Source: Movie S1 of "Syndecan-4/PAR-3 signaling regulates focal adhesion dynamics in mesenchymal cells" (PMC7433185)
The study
The authors use cultured rat astrocytes (cell line DI TNC1) and mouse fibroblasts to ask how the neuronal surface protein Thy-1, which binds integrin and Syndecan-4 on the cells, acts on cell adhesion and migration, and whether the adaptor protein PAR-3 has a part in it.

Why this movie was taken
It is the control-siRNA condition with Thy-1-Fc (PAR-3 present), to be compared with PAR-3 siRNA and with the control protein TRAIL-R2-Fc. DI TNC1 cells carry mCherry-vinculin (red), a marker of focal adhesions. They were kept in 10 µM nocodazole for 4 h, which depolymerises microtubules; it was then washed out (time zero), letting microtubules regrow, and Thy-1-Fc was added. Single panel, epifluorescence, 30 min in total. The methods state one image per minute, but the file has 61 frames, which would fit about 30 s per frame; the interval is therefore unsure. No clock or scale bar is visible in the frames supplied.

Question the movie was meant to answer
What do the vinculin-marked focal adhesions do over time after nocodazole washout with Thy-1-Fc, and when and where in the cell?

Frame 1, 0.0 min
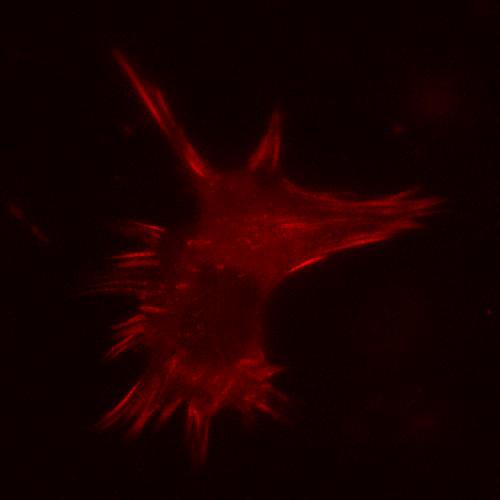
This astrocyte holds its substrate through focal adhesions, where clustered integrins connect the matrix to contractile actin bundles through talin and vinculin. Vinculin joins adhesions under load, so mCherry-vinculin reports where the cell is gripping, although it does not measure force directly. In other cells, losing microtubules frees the RhoA activator GEF-H1, so myosin pulls harder and adhesions enlarge. When microtubules regrow toward adhesions, they promote disassembly, partly through FAK, dynamin and integrin endocytosis. Thy-1-Fc adds a second input by engaging integrin and Syndecan-4. The experiment asks how adhesions turn over when both inputs act with PAR-3 present.

At washout the cell is strongly anchored: long vinculin-rich adhesions radiate along two broad margins, oriented as if pulled toward the cell body, and others line the narrow processes. The smooth concave edge between the broad process and the cell body carries few adhesions apart from one intense streak, and probably spans anchored points under tension. Small central plaques sit within diffuse signal, probably vinculin that is not in adhesions, while the dim oval is probably the nucleus. This fits a contractile, microtubule-depleted state, but with no image before nocodazole and no microtubule label, that remains an inference.

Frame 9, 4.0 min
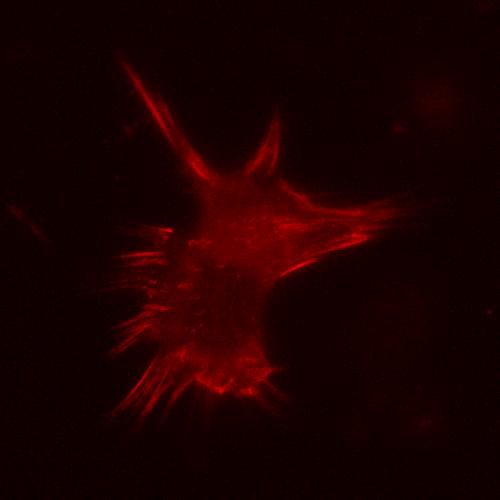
The astrocyte is losing its grip at selected margins and its contractile body is pulling in the freed edge. Little changes for about 1.5 min. Then the adhesions at the tip of the lower margin, farthest from the processes, lose vinculin, and by 3.5-4 min that edge has withdrawn into a bright, scalloped rim. The rim may be vinculin gathered with the retracting edge, or simply thicker cytoplasm. The broad process also shortens from its tip, while along the side margin and lower flank, adhesions dim at their outer ends and shift slightly inward, as if sliding under tension. The short process and central plaques persist, so bleaching does not explain the local loss.

Regrowing microtubules could be triggering release, but in fibroblasts most washout-induced disassembly comes later. Residual RhoA-driven contraction, or the RhoA/ROCK signalling known downstream of Thy-1 in astrocytes, probably contributes; this movie alone cannot separate them.

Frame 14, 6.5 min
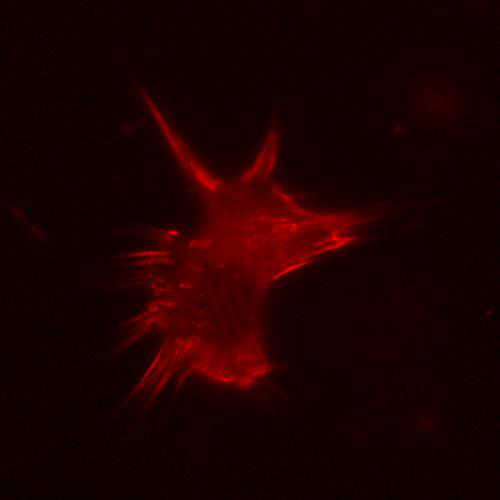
The astrocyte is contracting at about its fastest, and release has spread to the two narrow processes. The long thin process, which had held since washout, shortens steadily from its tip from about 4.5 min while its base moves toward the cell body, and the short process draws in more clearly. The broad process retracts further, leaving faint lines beyond its tip that are probably retraction fibres still tethered to the substrate. The lower rim keeps withdrawing, more slowly than at first, so local release gives way to a general inward pull.

Many surviving adhesions slide or shorten rather than vanish: along the lower flank their outer ends fade while their inner parts stay vinculin-rich, the streak under the broad process moves inward intact, and the paired side-margin adhesions shift inward slightly as whole streaks. Sliding means the integrin-matrix bond slips while the link to actin holds, probably under myosin pull. Regrowing microtubules could contribute: in fibrosarcoma cells, driving microtubules onto one adhesion triggers local GEF-H1 and myosin activity, then sliding and disassembly (PMC11217342). Microtubules are unlabelled here, so the source of the pull stays open.

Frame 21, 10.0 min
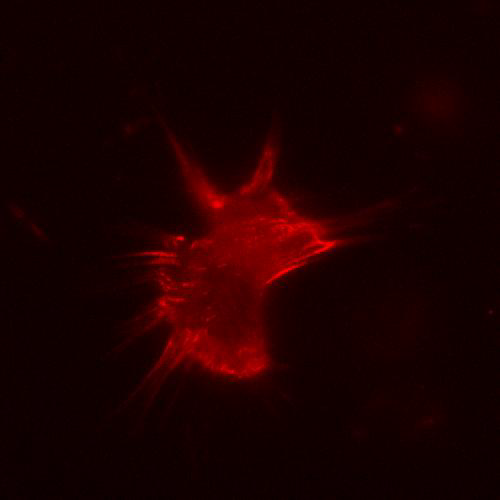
The astrocyte goes on contracting but is already slowing: by 10 min its footprint shrinks at about a third of the rate seen around 5 min, and the narrow processes now yield more than the margins. The long process keeps shortening and also blurs and dims, so it is probably losing adhesions and lifting off the substrate. Its base meanwhile thickens into a compact bright spot, where retracted material may be collecting. The broad process pulls back behind a sharp, vinculin-rich rim, leaving clearer retraction fibres. Its lower-edge streak stays bright as it moves inward, which suggests this part of the edge is still under tension.

Along the lower flank the adhesions become thinner and fainter, the outer parts first. The paired side-margin adhesions do not hold their place: their vinculin-rich bodies slide inward with the cell, inner and outer ends together, leaving only faint threads where they began. That is the pattern expected if bonds to the matrix slip while the actin link holds, so these adhesions resist the pull by dragging rather than by staying fixed. No margin advances, so release is not yet balanced by new protrusion. Whether microtubules have reached the dissolving sites remains unknown.

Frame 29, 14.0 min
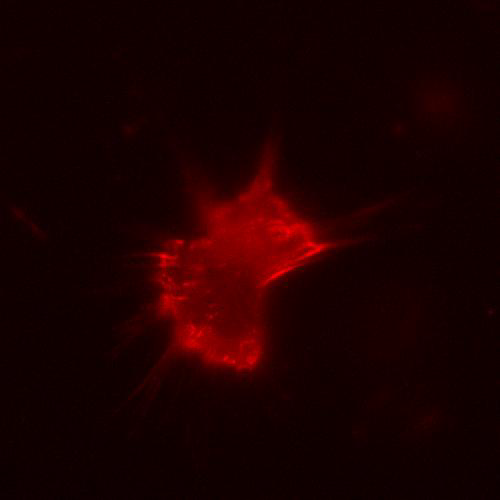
The astrocyte is now losing its long peripheral adhesions, including those that had resisted by sliding, while its body rounds inward. The lower-flank streaks go first, mostly by about 12 min, leaving faint retraction fibres outside the edge and short vinculin clumps just inside it. In the paired side-margin adhesions sliding gives way to shortening: from about 10 min their inner ends stop moving while the outer parts keep losing vinculin, mostly by 12-13 min. What is left brightens at the edge, so vinculin is concentrating in short inner anchors. Since the inner plaques also stay bright, the cell is probably trimming its adhesions from the outside in.

The long process fades to a haze and its basal spot disperses, which supports detachment and absorption into the body. The short process narrows to a spike. Diffuse vinculin signal rises in the upper body, as expected if the cell thickens or adhesions release vinculin, although slight defocus also contributes. The broad process's streak persists but softens, so that edge probably remains anchored. Overall withdrawal is slower, and clear protrusion is still absent.

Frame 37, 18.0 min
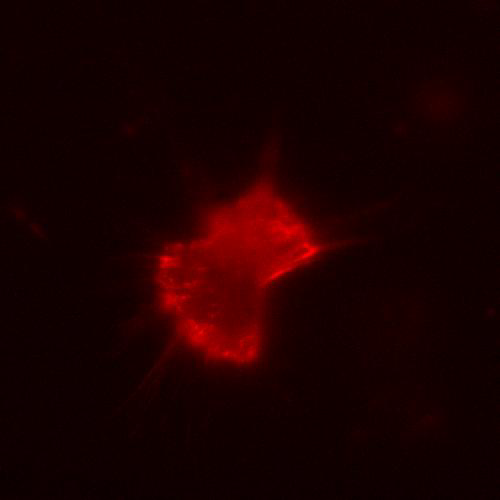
The astrocyte's withdrawal has dropped to a slow creep: its footprint shrinks by about 7% over these four minutes, at roughly a sixth of the fastest rate. It now sits on a compact base, held mainly by short vinculin clusters just inside its margins. The lower tip and broad process draw in a little and the side margin barely moves, so contraction is probably close to balanced by the remaining anchors, or has weakened.

Adhesion remodelling continues despite the slower shape change. The outer extensions of the paired side-margin adhesions have almost gone, leaving stubs at the edge, which supports outside-in trimming. The broad process's streak shortens from its outer end while its inner end stays put at the corner of the concave edge, so that corner probably still bears load. The short process dims to a faint spike, and the retraction fibres fade.

Central plaques also lose contrast as the upper body's signal evens out. This could be vinculin leaving adhesions, but thickening and softer focus would look similar. There is still no protrusion or clear new adhesion formation.

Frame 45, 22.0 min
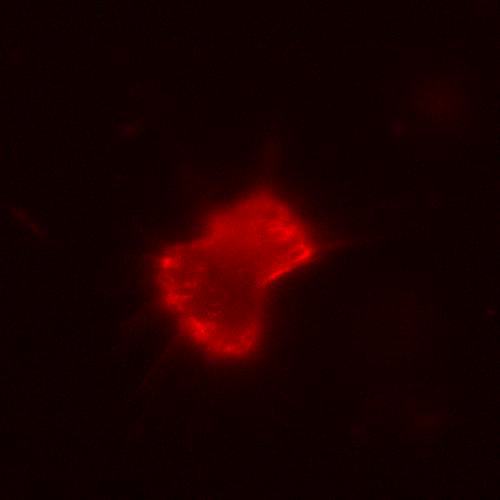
The astrocyte keeps creeping into a compact, still-anchored shape, and the movement is now uneven round its margin. The base of the short process yields most, flattening into a rounded shoulder as its spike nearly disappears, consistent with absorption into the body. The lower tip and the outer corner of the broad process draw in slightly, but the side margin holds its position, so its short anchors still carry enough load to resist the remaining pull.

Along that side margin the vinculin stubs keep about the same length, and the paired stubs run together into one rounder cluster. Outside-in trimming is therefore no longer evident there, although softer focus could also blur two stubs into one. The streak along the broad process still shortens as its corner moves in, and stays brightest toward that corner, which is probably a main remaining anchor there.

Retraction fibres fade too, but distant spots also dim, so bleaching or focus may contribute. No edge advances and no new adhesions are clear, so disassembly is not yet followed by respreading.

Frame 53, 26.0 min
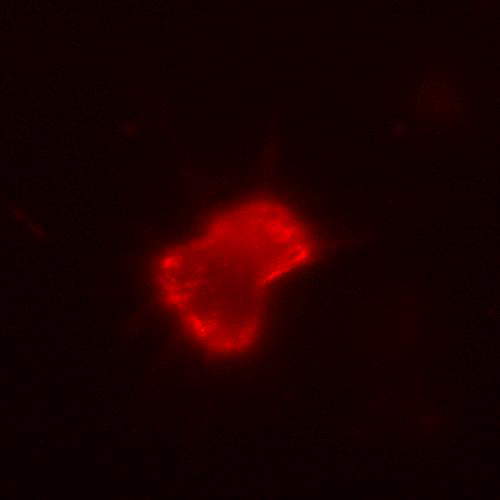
The astrocyte has reached a near-plateau: little adhesion is lost over these four minutes, and the remaining grip nearly holds what contraction is left. The side margin stays in place and its vinculin clusters keep much the same length and pattern, so outside-in trimming there remains at a halt. Vinculin molecules may still be exchanging within these clusters, which a steady image would not reveal.

Slow inward creep continues where anchorage is weaker. The former base of the short process rounds into a smooth dome, as expected if cortical tension is pulling in an edge with few adhesions. The lower tip withdraws slightly too. The broad process's streak keeps roughly its length and shifts slightly inward with its corner, which fits sliding under load better than further dissolution.

The fibres outside the lower flank have almost disappeared, through retraction, breakage or fading signal. No edge protrudes and no clear new adhesions form; in fibroblasts, reassembly after washout usually takes longer than this.

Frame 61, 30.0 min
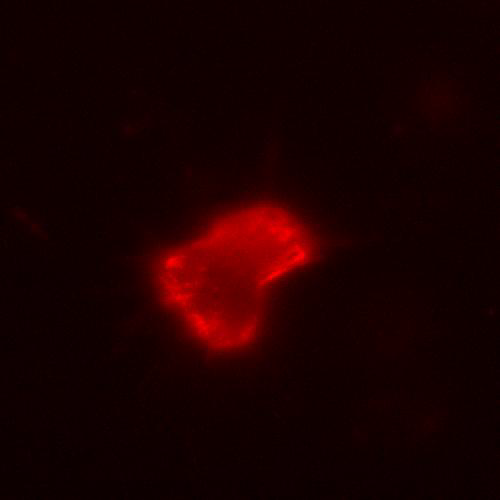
The astrocyte stays on its plateau: the remaining adhesions nearly hold the residual contraction, and there is no sign of respreading. The dome and lower tip creep inward very slightly, while the side-margin clusters keep their overall pattern. The broad process's streak remains, softening a little but staying brightest near the outer corner, so that corner probably still carries load.

Over the half hour, release starts at the lower tip and the broad process's tip together, by about 2 min, and spreads to the narrow processes by 6.5 min. The side-margin adhesions first slide inward, then lose their outer parts, mostly between 10 and 14 min. The footprint falls to about half, with some two thirds of that loss in the first 10 min, leaving short vinculin clusters around a smaller base. That is substantial but incomplete disassembly, accompanied by retraction and without visible reassembly. Microtubule regrowth and Thy-1-triggered contractility could both contribute; their shares, and PAR-3's role, can be judged only against the TRAIL-R2-Fc and PAR-3 siRNA movies, across more cells than this one.

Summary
Focal adhesions couple the matrix, through integrins, talin and vinculin, to actin that myosin pulls on; the cell stays spread while the bonds withstand that pull. In other cells, microtubule loss raises RhoA-driven contractility, and regrowth promotes adhesion disassembly. At 0 min this astrocyte is widely spread, with long radial vinculin-rich adhesions along its margins and processes. From about 2 min the lower tip and the broad process's tip release and retract together. By 6.5 min contraction is near its fastest, the narrow processes are shortening, and flank and side-margin adhesions slide inward or fade from their outer ends. Withdrawal is already slowing by 10 min. By 14 min most long peripheral adhesions are gone, the long process is a haze, and faint retraction fibres remain outside the body. From about 22 to 30 min short vinculin clusters and one persistent streak hold a compact, probably thicker cell, on about half its starting footprint, that creeps inward only slightly. The balance thus moved from strong anchorage through selective release to a near-plateau, with no visible respreading.

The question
After washout with Thy-1-Fc, vinculin-marked adhesions slide, shrink and in many places disappear, mostly within the first 14 min. Loss begins at the lower and broad-process tips (visible by 4 min), spreads to the narrow processes (6.5 min), then removes the lower-flank adhesions and the outer parts of the side-margin ones (10-14 min). Short clusters inside the margins and the broad process's streak remain at 22 and 30 min, and no clear reassembly follows. In the companion movies, the single cells given TRAIL-R2-Fc, or PAR-3 siRNA with either ligand, keep about 90% or more of their footprint, and the control-siRNA TRAIL-R2-Fc cell keeps most adhesions in place. Strong retraction is therefore seen only with Thy-1-Fc and PAR-3 present, but with one cell each, of different starting shapes, and fading in the PAR-3 siRNA Thy-1-Fc cell, this suggests rather than shows an effect of Thy-1 or PAR-3. Here microtubules are unlabelled, retraction accompanies the loss, softer focus and thickening hide late central adhesions, and absolute times depend on the uncertain frame interval.

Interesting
1. Long side-margin adhesions go in two steps: whole streaks slide inward until about 10 min, then the inner ends stop while the outer parts lose vinculin by 14 min. Integrin bonds may slip first, then be removed from the outside. I am confident of the pattern, less of the mechanism. Image integrin, vinculin and microtubules together by TIRF, with and without low-dose blebbistatin or dynamin inhibition.

2. The broad process's streak beside the concave edge outlasts its neighbours, shortening and moving inward but still bright at 30 min. It may be a load-bearing anchor for a tensed actin arc, or a site microtubules rarely reach. Its persistence is clear, the tension a guess. Laser-cut the adjacent arc and measure recoil and vinculin loss; a vinculin tension sensor would help.

3. The cell shrinks to about half its footprint without protruding. Contractility may outweigh Rac-driven spreading, but light damage or a failing cell could do the same; the TRAIL-R2-Fc cell stays spread, which makes simple light damage less likely if it was imaged in the same way. Follow such cells for hours with viability dye and RhoA and Rac sensors, add ROCK inhibitor, and compare cells imaged only at the end.

